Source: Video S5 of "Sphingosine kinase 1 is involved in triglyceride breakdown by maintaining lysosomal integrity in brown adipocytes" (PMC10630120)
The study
The authors ask what sphingosine kinase 1 (SphK1), an enzyme that makes sphingosine 1-phosphate, does in mouse brown fat. They compare wild-type (Sphk1+/+) and knockout (Sphk1-/-) mice, and brown adipocytes differentiated in culture from their brown fat.

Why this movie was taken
It is one of a pair (Videos S4 and S5) comparing live brown adipocytes of the two genotypes. The file has no genotype label; from the order it is probably the Sphk1-/- one, but this is not certain. No drug is mentioned for this pair. Red is LAMP1-mCherry, a transfected lysosome marker; green is BODIPY 493/503, which stains lipid droplets. Single panel, spinning-disk confocal, 37°C. Images were taken every 10 s; the printed clock runs from 0:00 to 5:00, most likely min:s. The 91 frames exceed the roughly 31 time points expected, so some may be interpolated. Scale bar 20 µm.

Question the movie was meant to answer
How do the lysosomes in these cells move, if at all, over the recording?

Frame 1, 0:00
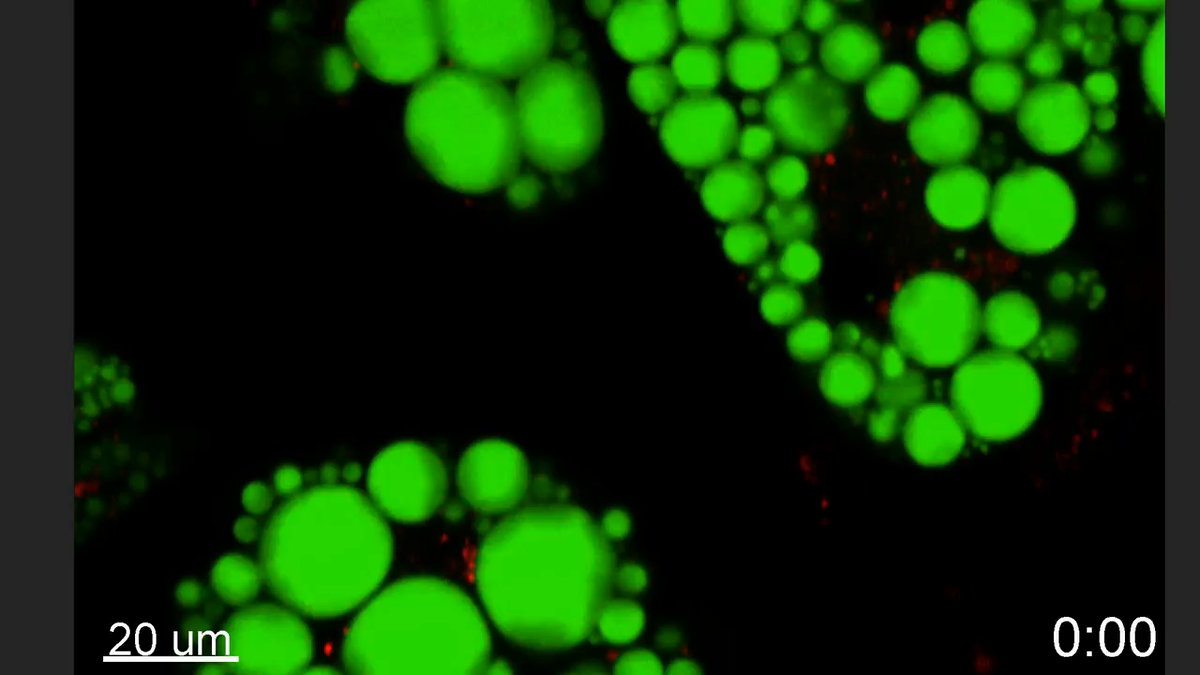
These are cultured brown adipocytes, fat-storing cells that burn lipid for heat. Each packs its triglyceride, stained by BODIPY, into many droplets, the largest nearly 20 µm across, leaving the cytoplasm as narrow channels and a few open pockets. Lysosomes, marked by LAMP1-mCherry in their membrane, work in that space. They degrade material delivered by endocytosis and autophagy, including lipid and sphingolipids, whose breakdown yields the sphingosine that SphK1 converts to sphingosine 1-phosphate. In other cells, kinesin and dynein carry lysosomes along microtubules in bursts, with pauses and tethering between them, and this brings them to their cargo. The movie asks whether lysosomes here make such runs or only jiggle in place; the cells are probably Sphk1-/-, but the file does not confirm it.

At the start the cells are heavily lipid-loaded and multilocular. In the upper right cell, small, dim lysosomes are scattered through the central pocket and gathered beside large droplets, bordering a dark area that is probably the unlabelled nucleus. The lower cell holds a brighter cluster wedged between large droplets. Such closeness could mean lysosome-droplet contact, or simply crowding into the only cytoplasm available. Sparse signal may reflect uneven transfection rather than few lysosomes, and one frame cannot show movement.

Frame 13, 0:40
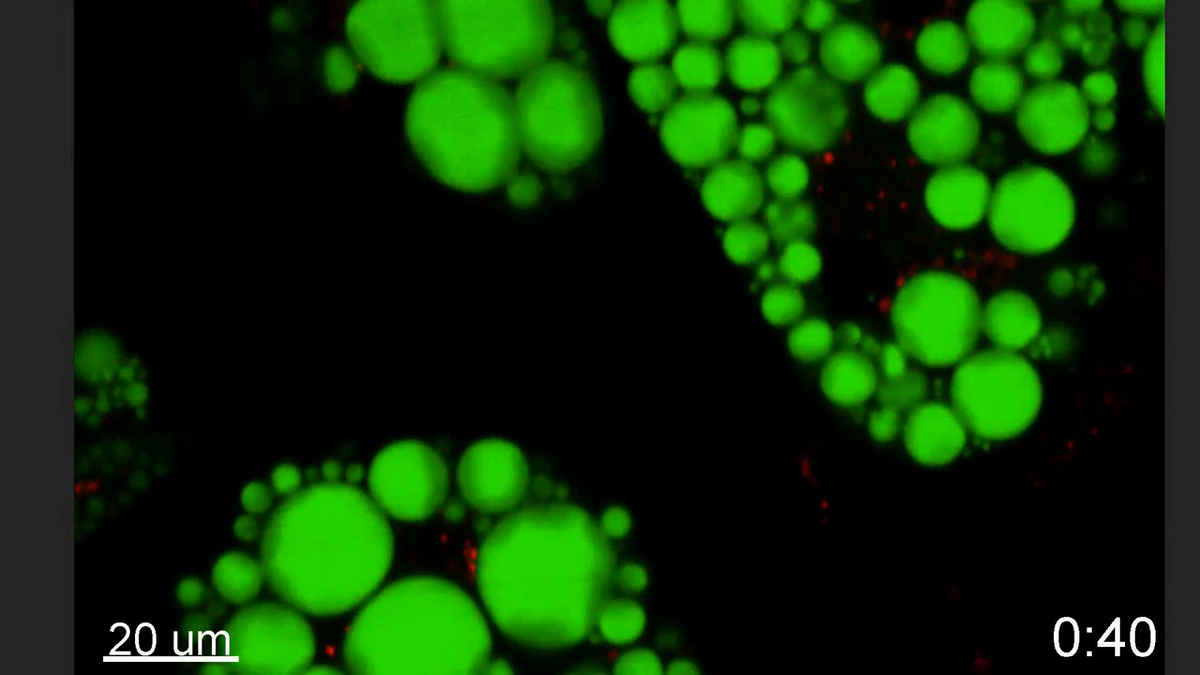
Over these 40 seconds, most LAMP1-marked lysosomes that can be followed hold their places. The upper part of the cluster wedged beside the large droplet in the lower cell, the lysosome at the edge of the upper right cell's central pocket and the pair just outside that cell's droplets all stay within about a micrometre, although the lowest bright member of the cluster fades by 0:40, perhaps by leaving focus. The dim lysosomes inside the pocket keep their arrangement too; a few brighten in place, as expected if they enter the focal plane. This looks more like confinement or tethering than sustained transport, and successive images about 3 s apart leave little room for long excursions. At the upper right cell's outer margin, dimmer patches change shape over 1-2 µm, which could be short motor-driven moves or focus changes.

The clearest motion is in lipid: at the far left, a group of small droplets creeps about 2 µm outward as a larger one comes into view beside it. The lysosome patch below barely moves, so the shift is local, perhaps from cytoplasmic flow or a cell edge changing shape. Droplets elsewhere keep their size and packing, with no visible fusion or lipolysis.

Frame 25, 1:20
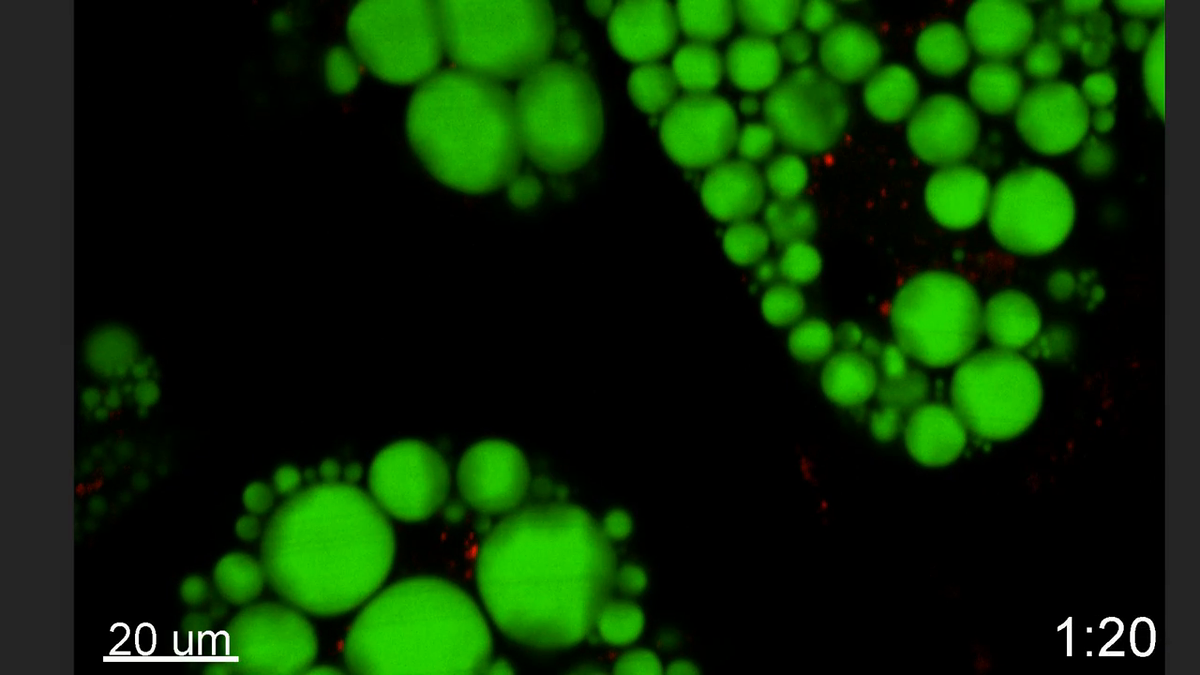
The lower cell's LAMP1 cluster rearranges abruptly, while most other lysosomes hold their places. Until 1:00 two bright lysosomes lie about 1.4 µm apart along the large droplet; by 1:08 they overlap in one brighter spot, a fainter spot has appeared about 2 µm above it, and a dim one remains below. One simple reading is that the lower lysosome jumped up by 1.5-2 µm within a few seconds, still inside its channel. In other cells, motor-driven lysosomes move at a median of about 0.6 µm/s (PMC3908945), so a brief motor pull would fit; a neighbour shifting through focus would also fit. It did not grow into a run.

The lysosomes at the edge of the upper right cell's pocket, the one touching its large lower droplet and the pair outside its droplets remain within about 1 µm. At that cell's outer margin, two lysosomes can be followed: one makes a step of about 1 µm shortly before 1:20, the other barely moves.

At the far left, the droplet group creeps another 1.6 µm or so (0.04 µm/s). Its large and small droplets advance together, and faint lysosomal signal beneath them shifts along, while the brighter patch below stays put. Shared, slow movement fits local cytoplasmic flow or a changing cell edge better than individual motor-driven transport.

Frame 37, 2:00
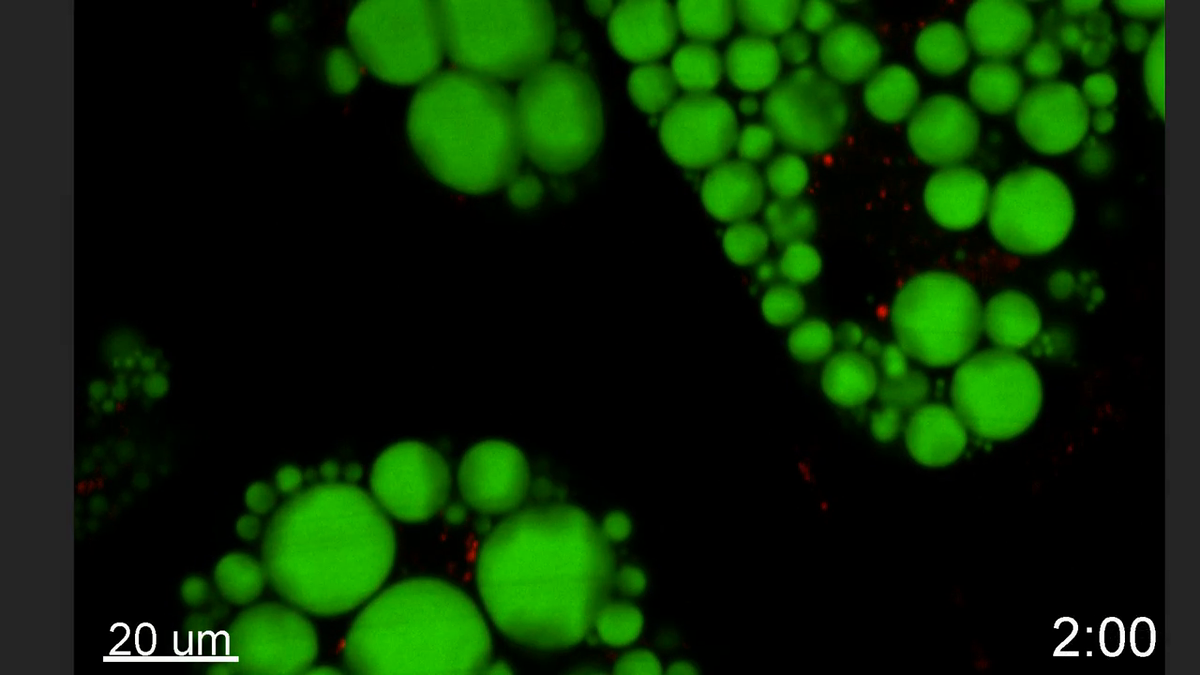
The lysosomes remain largely confined, now for two minutes. Those at the upper edge of the upper right cell's pocket and outside that cell's droplets stay within about 1 µm. The lysosome touching the large lower droplet shifts less than a micrometre but looks brighter and rounder, probably by moving into focus or overlapping a neighbour. Persistence beside the same droplet is compatible with tethering, though trapping in narrow cytoplasm would look similar.

In the lower cell's channel, the single bright spot separates into two just before 2:00: one lysosome slides roughly a micrometre up along the large droplet's surface and the other stays. The two had therefore probably overlapped or touched without fusing; fission of one lysosome would look the same. The move is short and ends within seconds, so it is local repositioning rather than transport to another part of the cell. Faint LAMP1 spots come and go at cell margins, including beside the upper left cell's droplets.

At the far left, the small droplets creep another 1.5-2 µm outward, while their large neighbour steadily blurs and dims. It is most likely leaving the focal plane, since lipolysis would not empty it so quickly. The group therefore probably also moves or tilts in depth, as flowing cytoplasm or a changing cell edge could cause.

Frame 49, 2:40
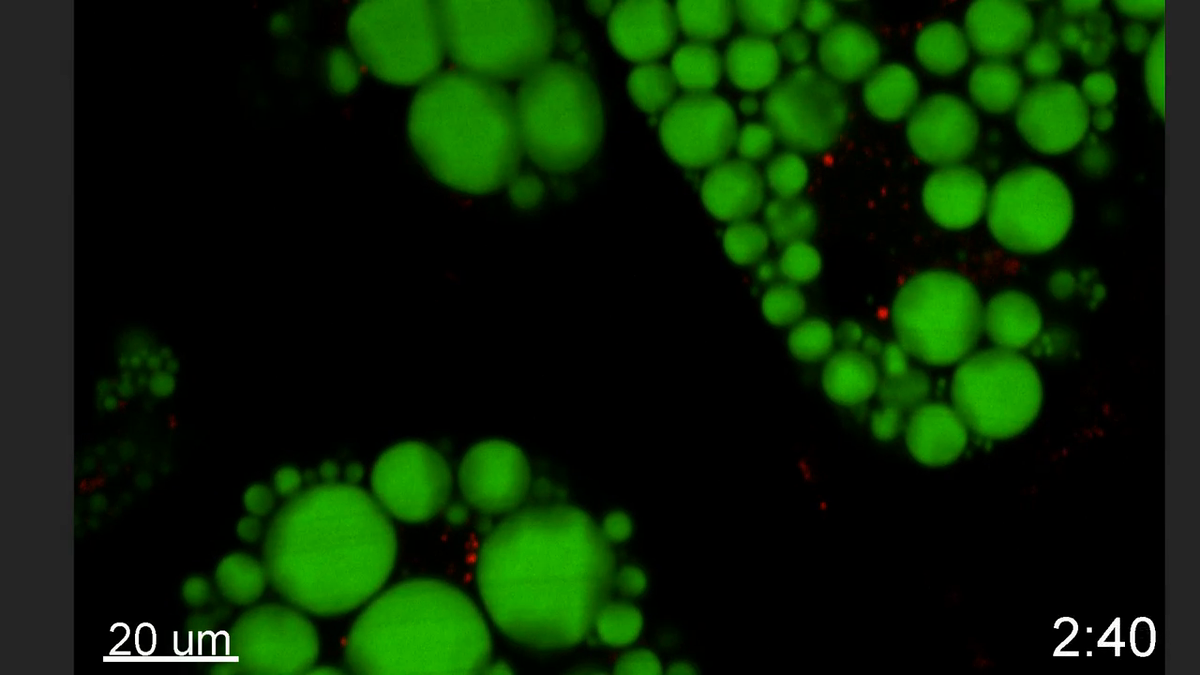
Most lysosomes remain confined, including dim ones. In the upper right cell's central pocket, three or four faint LAMP1 spots keep nearly the same arrangement throughout. Since these spots lie away from large droplets, squeezing between droplets cannot be the whole explanation; tethering, long pauses on microtubules or a crowded cytoplasm could each hold them. The brighter lysosome touching the large lower droplet stays put, as do those in the lower cell's channel and the pair outside the upper right cell.

The exception starts at the upper right cell's outer margin. From about 2:25 an elongated LAMP1 structure separates from the upper group there, and by 2:40 it has begun to slide along the margin while the spots above it stay. It is one stretched lysosome or two together. A second change lies in the gap between the cells: a faint LAMP1 patch appears near 2:33 and shifts 2-3 µm by 2:40 as it dims, too briefly to say whether it belongs to a cell.

Beside the far-left droplets a LAMP1 spot appears near 2:20, where arrival by transport and entry into focus cannot be separated. The droplets creep about 0.9 µm together, more slowly than before, still as a bulk movement of that region.

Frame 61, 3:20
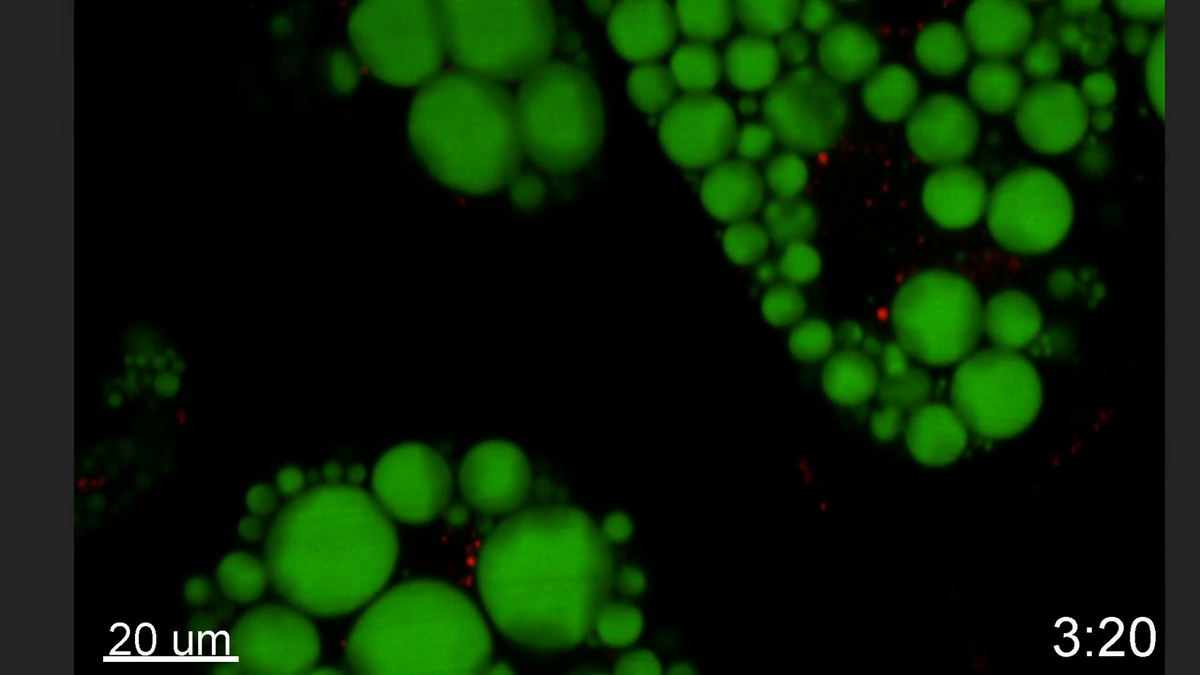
One LAMP1-marked lysosome now travels. At the upper right cell's outer margin, the elongated structure slides steadily along the cell edge by about 3.5 µm, at roughly 0.09 µm/s, toward another lysosome lower down. That neighbour creeps about 1.5 µm the same way, so local flow may contribute, but the spots above stay, so the whole margin is not moving. The speed is several-fold below the median of about 0.6 µm/s for motor-driven lysosomes in other cells (PMC3908945). A slow or loaded motor, or movement with the cell cortex, could drive it.

Elsewhere confinement extends past three minutes. The lower cell's LAMP1 cluster keeps its arrangement, and the lysosome touching the upper right cell's large lower droplet barely moves. The one at that cell's upper pocket edge shifts only about 0.7 µm, as thermal jiggling on a tether or a brief motor tug could cause.

Between the cells, the faint LAMP1 patch returns, jumps about by 1-2 µm between images, elongates and is brightest near 3:00, then is gone by 3:08. Such erratic motion in the gap fits a fragment drifting in the medium better than transport.

The far-left droplets slow, advancing only about 0.7 µm. The LAMP1 spot beside them moves about 1.6 µm in the same direction, compatible with flow plus a little movement of its own.

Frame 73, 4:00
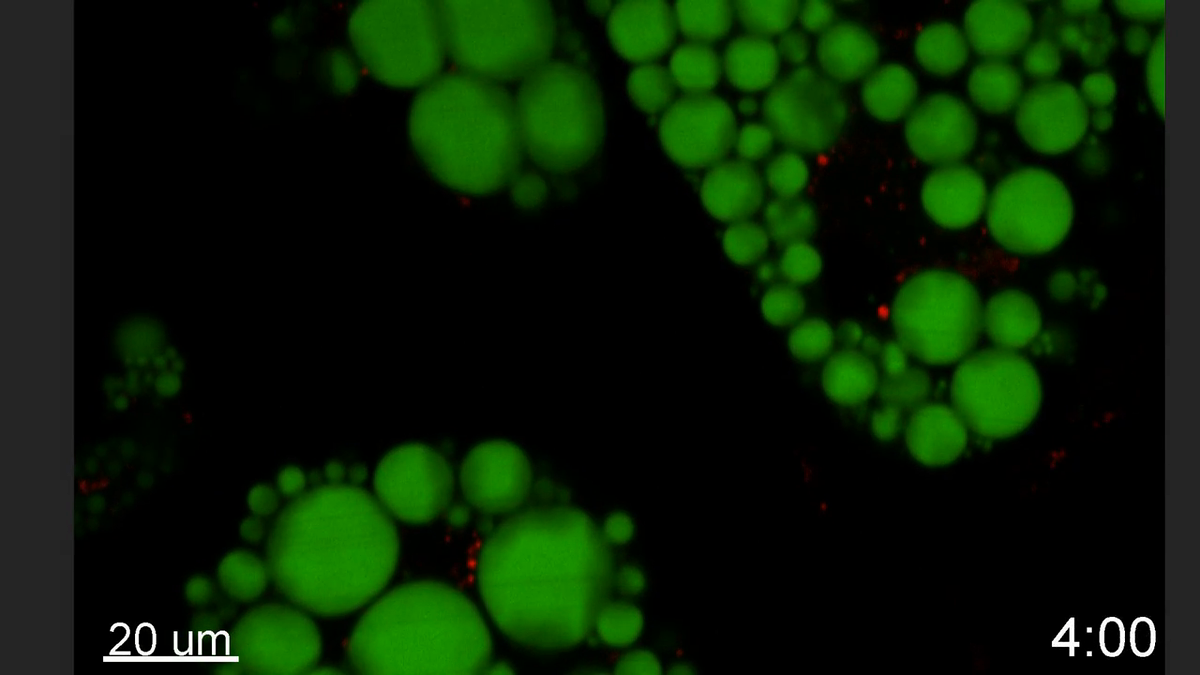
The travelling lysosome at the upper right cell's outer margin reaches its neighbour. It covers another 3 µm along the cell edge, at the same slow pace, and by about 3:47 lies against the lower lysosome; the two then stay together, still showing separate lobes. From 2:33 it has gone about 7 µm in nearly a straight line, while two lysosomes higher on the margin stayed within about a micrometre. This is directed movement, not jiggling. Whether the contact leads to exchange of content cannot be told, and nothing here shows fusion.

The other lysosomes stay confined through four minutes. The lower cell's LAMP1 cluster keeps its order along the large droplet, and the lysosomes at the upper right cell's pocket edge and beside its large lower droplet shift by less than about half a micrometre. The dim spots inside the pocket also hold their pattern, which favours lasting restraint over chance pauses between runs.

At the far left, the droplet group has almost stopped, while its large droplet gradually returns to view. That supports its having left the focal plane rather than lost lipid, so this region shifts in depth as well as sideways. The nearby LAMP1 spot moves about 1 µm onward, suggesting uneven flow or a little movement of its own.

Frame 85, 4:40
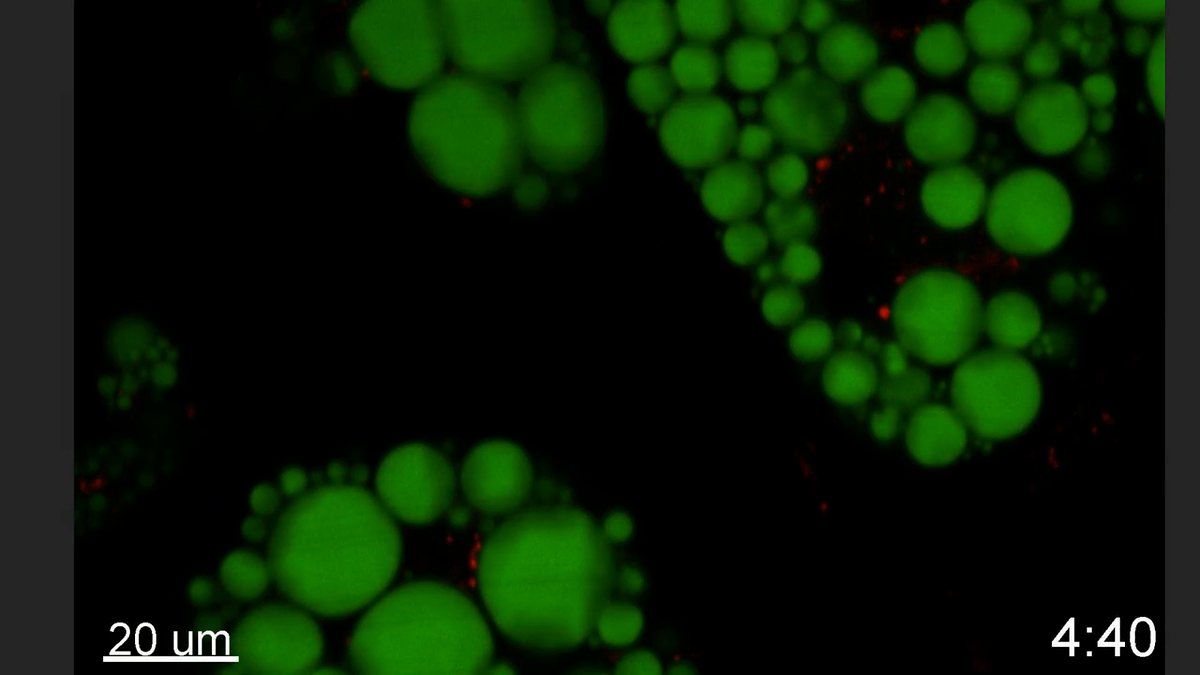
Lysosome confinement holds for most of the cells to 4:40, nearly the whole recording. The LAMP1-marked lysosome beside the upper right cell's large lower droplet shifts by only about 0.2 µm, and the dim pocket spots keep their arrangement. At the upper pocket edge, one lysosome moves about 0.6 µm, mostly within the first 15 s, then stays near its new place and looks broader. A brief motor tug, slack in a tether, or overlap with a neighbour could explain this; it shows neither fusion nor a sustained run. The lower cell's cluster shifts by about half a micrometre, as its left-side droplets edge the same way, suggesting slow movement of shared cytoplasm.

At the upper right cell's outer margin, the lysosome that travelled there stays with its neighbour. The joined lobes turn and rearrange within about a micrometre but do not move on, so the journey ended at this contact, whether by capture, by loss of the driving force or by an obstacle.

At the far left, droplet movement picks up again to about 1.5 µm, but in a new direction, along the cell edge and slightly back. The nearby LAMP1 spot moves about 0.8 µm, still outward, so simple carriage by one uniform flow is less convincing; uneven flow or slow independent movement is possible.

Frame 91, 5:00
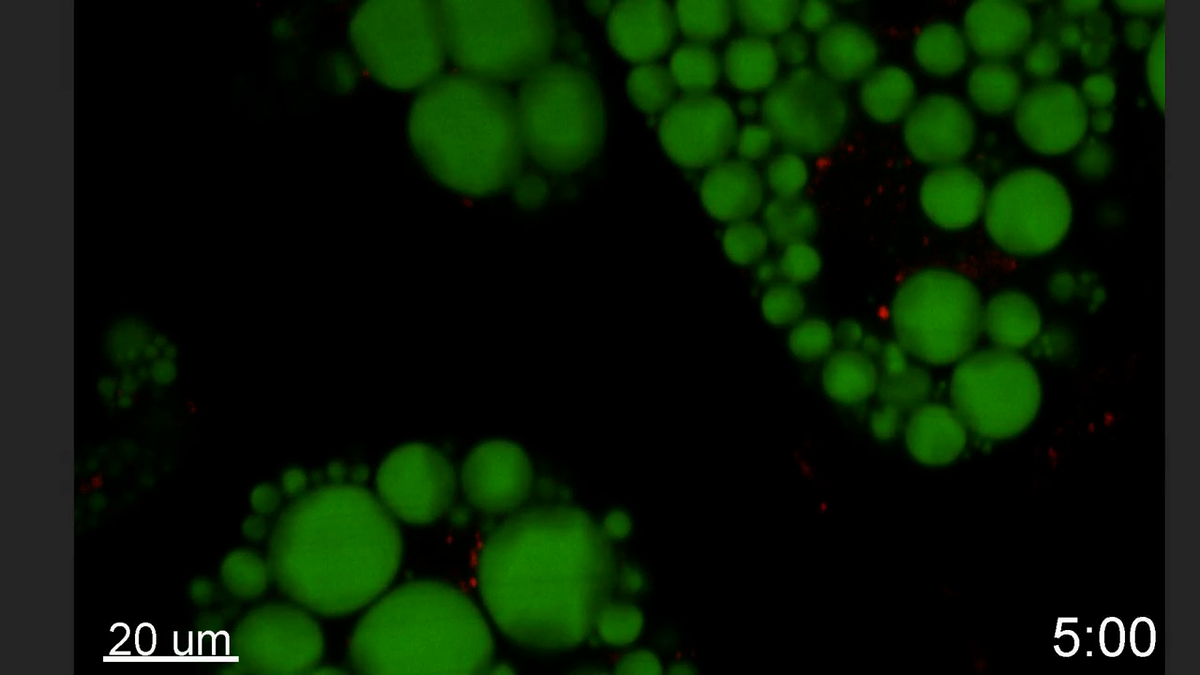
Most LAMP1-marked lysosomes finish the recording as they began, held in place. Over these last 20 s, the one beside the upper right cell's large lower droplet and those at the upper pocket edge shift by no more than about 0.2 µm, and the dim pocket spots keep their pattern. In the lower cell's channel, the brightest lysosome stretches along the droplet surface, probably as two neighbours overlap. The two joined lysosomes at the upper right cell's margin stay together, and one above them brightens almost in place, which fits movement into focus. The far-left droplets slow, moving about half a micrometre, while the nearby LAMP1 spot creeps on by about 0.7 µm.

Across five minutes, lysosomes mostly jiggled, took short steps or drifted slowly with cytoplasm. The clear exception was the margin lysosome that slid about 7 µm at 0.09 µm/s; no followed lysosome ran at the usual motor speed for more than one step between images. Tethering, weak motor engagement and crowding all remain possible. In other cells, lipid can control motors: cholesterol, sensed by ORP1L, regulates dynein-driven transport of late autophagosomes (PMC4906411). Whether SphK1 loss affects lysosomes here needs confirmed genotype and the paired movie.

